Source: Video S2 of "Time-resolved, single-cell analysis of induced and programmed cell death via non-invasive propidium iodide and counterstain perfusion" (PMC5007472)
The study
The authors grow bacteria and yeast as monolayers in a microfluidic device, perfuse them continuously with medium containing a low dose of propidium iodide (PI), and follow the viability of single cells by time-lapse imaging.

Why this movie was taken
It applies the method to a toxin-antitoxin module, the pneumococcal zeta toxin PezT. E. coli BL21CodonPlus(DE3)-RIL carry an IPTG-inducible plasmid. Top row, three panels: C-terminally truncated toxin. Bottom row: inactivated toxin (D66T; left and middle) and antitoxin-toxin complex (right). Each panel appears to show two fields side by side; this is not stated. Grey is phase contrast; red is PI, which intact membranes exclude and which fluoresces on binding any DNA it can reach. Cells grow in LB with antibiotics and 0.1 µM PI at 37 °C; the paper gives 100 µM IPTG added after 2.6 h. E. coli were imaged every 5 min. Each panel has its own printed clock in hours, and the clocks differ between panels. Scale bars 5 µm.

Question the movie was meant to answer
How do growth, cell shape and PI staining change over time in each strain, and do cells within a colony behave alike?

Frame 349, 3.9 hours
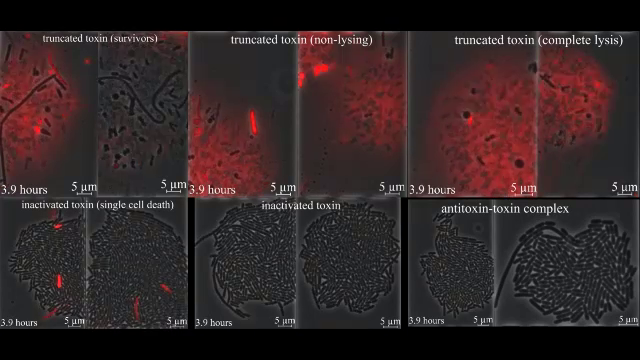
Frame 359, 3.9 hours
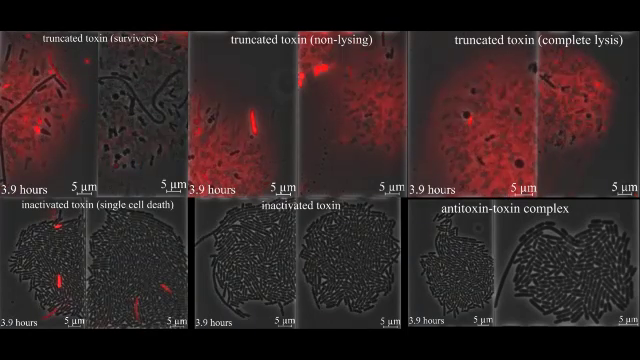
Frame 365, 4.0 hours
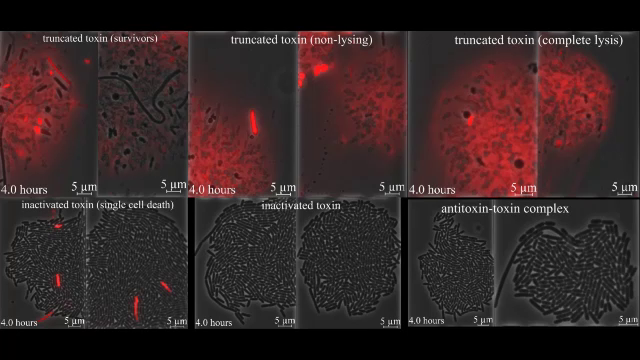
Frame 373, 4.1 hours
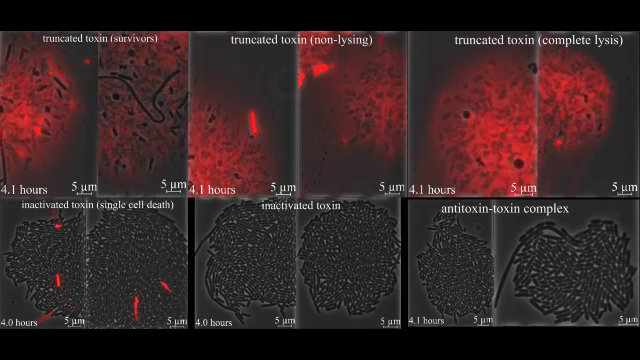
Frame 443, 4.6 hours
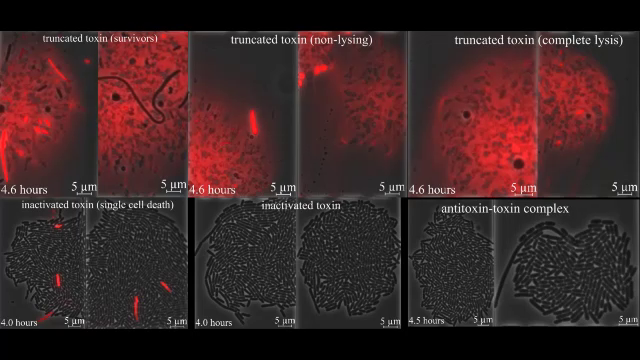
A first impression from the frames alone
A single filament loses its cytoplasm first and its path stains only later. Seen: the filament is phase-dark at 3.9 h and loses its density by 4.0 h without filling with PI. By about 4.3 h an elongated bright PI streak lies near its former upper end and persists. Inference: the ghost probably kept DNA that stained minutes after lysis, a single-cell version of the delay in the right survivors field. This would reverse the usual order, in which PI entry announces death.

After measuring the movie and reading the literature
Late red streak is a different cell
A long bacterium empties between two images about 5 minutes apart and its path never lights up above the surrounding DNA haze; the red streak credited to it is a neighbouring cell that was already faintly red about half an hour earlier.

What could not be tested comes first. No other movie shows this toxin in E. coli, so the event cannot be replicated elsewhere; raw fluorescence is unavailable; and events within one 5-minute step are not resolved. The neighbour's identity rests on a track with jumps.

The claim was that one filament lost its cytoplasm and that its remains stained with propidium iodide (PI) minutes later.

The first half holds. Filament A is phase-dark at frame 360 (contrast -21) and gone at 361 (-1). It excluded the red haze beforehand (-20); afterwards its path rises only to haze level (-8 to +2). Lateral profiles show no ridge. Two other filaments in the field behave alike: 3 of 3 emptied filaments measured show no later PI excess (range -8 to +4). They were picked because they could be traced, so this is not a frequency for the colony.

The second half fails: 0 of 1. The streak is a neighbouring cell lying across A's tip. It is faintly red at frame 301, about half an hour before A empties, and brightens to a plateau near frame 409 (R-G 16, 74, 116, 157 at 301, 337, 364, 409). It lies a median 10 pixels off A's path, at about 50 rather than 144 degrees, and both bodies are visible together at 325-360. This meets the first reader's own refutation test.

Some measurements pull the other way. The neighbour's outline overlaps its previous position by only 0.59-0.70 at three steps, one of them the step when A empties. A fixed line therefore shows an apparent sudden onset at 364. Single stretches of A's path reach +16, so faint residual DNA cannot be excluded.

The measurement does detect staining where it occurs. A lower segment on the panel edge, nearly continuous with A, stays dark after A empties and then fills from its upper end (excess +4, +47, +93 at 385, 409, 433). A shallow notch suggests two cells. This is one case, and a link between the two deaths is untested.

The paper already reports lysis with stained extracellular DNA and non-lytic PI-positive cells (Figure 4f), and its supplement mentions E. coli lysis with DNA loss in another treatment. Earlier work shows that the toxin causes bulging, permeabilisation and lysis. Why the neighbour became permeable, and where A's DNA went, is not shown. The finding as written should be dropped.

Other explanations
1. First reader's reading: A's ghost kept DNA that stained late. For: a bright streak near A's upper end at 4.3 h; fixed-line jump at 364. Against: B is red before A empties, lies off A's path, and A's path shows no excess; 0 of 3 emptied filaments stained late. Probability 0.02.
2. Weak residual DNA hidden by haze, coarse colour and display scaling. For: local deviations of up to +16 levels. Against: no continuous outline; a nucleoid as bright as the lower segment (+93) or streak (+45 to +54) would be seen. Cannot be excluded at a few levels. Probability about 0.1 (overlaps with the best explanation).
3. Coding or display artefact. Frames 349-360 have a colour shift. Against: A's loss coincides with a true time-point change and the debris spot at (87,61) stays put. Probability 0.02.
4. The lower segment is the same cytoplasm as A. For: nearly continuous in phase. Against: still dark in frames 361-421, about 25 min after A emptied; a shallow notch at y about 125 (green 24-34 versus about 17-23 nearby) in 5 of 5 frames, 313-360. The notch is a few grey levels, and a similar one at y 146-149 in some frames weakens it. Probability below 0.05.

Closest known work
PMC5007472 (source, passages opened) is nearest: lysis with red extracellular DNA, and non-lytic PI+ cells, in this same movie. What differs: no trace of this filament. PMC3062530 (passages opened): PezT in E. coli causes bulges, permeabilisation and lysis; PI influx measured in bulk, no filament-level order in the passages read. PMC8372035 (passages opened): single-cell lysis of E. coli filaments under beta-lactam; different trigger. PMC7082316 (opening of abstract only): lysis timing of filaments. PMC12663178 (opening of abstract only): single-cell PI uptake after cavitation. Left as new: nothing for the claim; only the anecdote of one adjoining lower segment (1 of 1).

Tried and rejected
Could ghost movement hide the stain? Lateral profiles to +-12 px show no central ridge. Does the fixed-line jump at 364 mean sudden onset? Ridge tracking shows B moving onto the line. Do other emptied filaments stain late? 0 of 2 further ones. Fixed-line phase on the lower segment read +3 to +9 in most frames at 313-364 (not dark): the line missed the cell at the panel edge, and row minima show it dark. PI gradient along it before frame 385 follows the haze, so only the later front is used. Five literature searches gave nothing that rescues the claim.

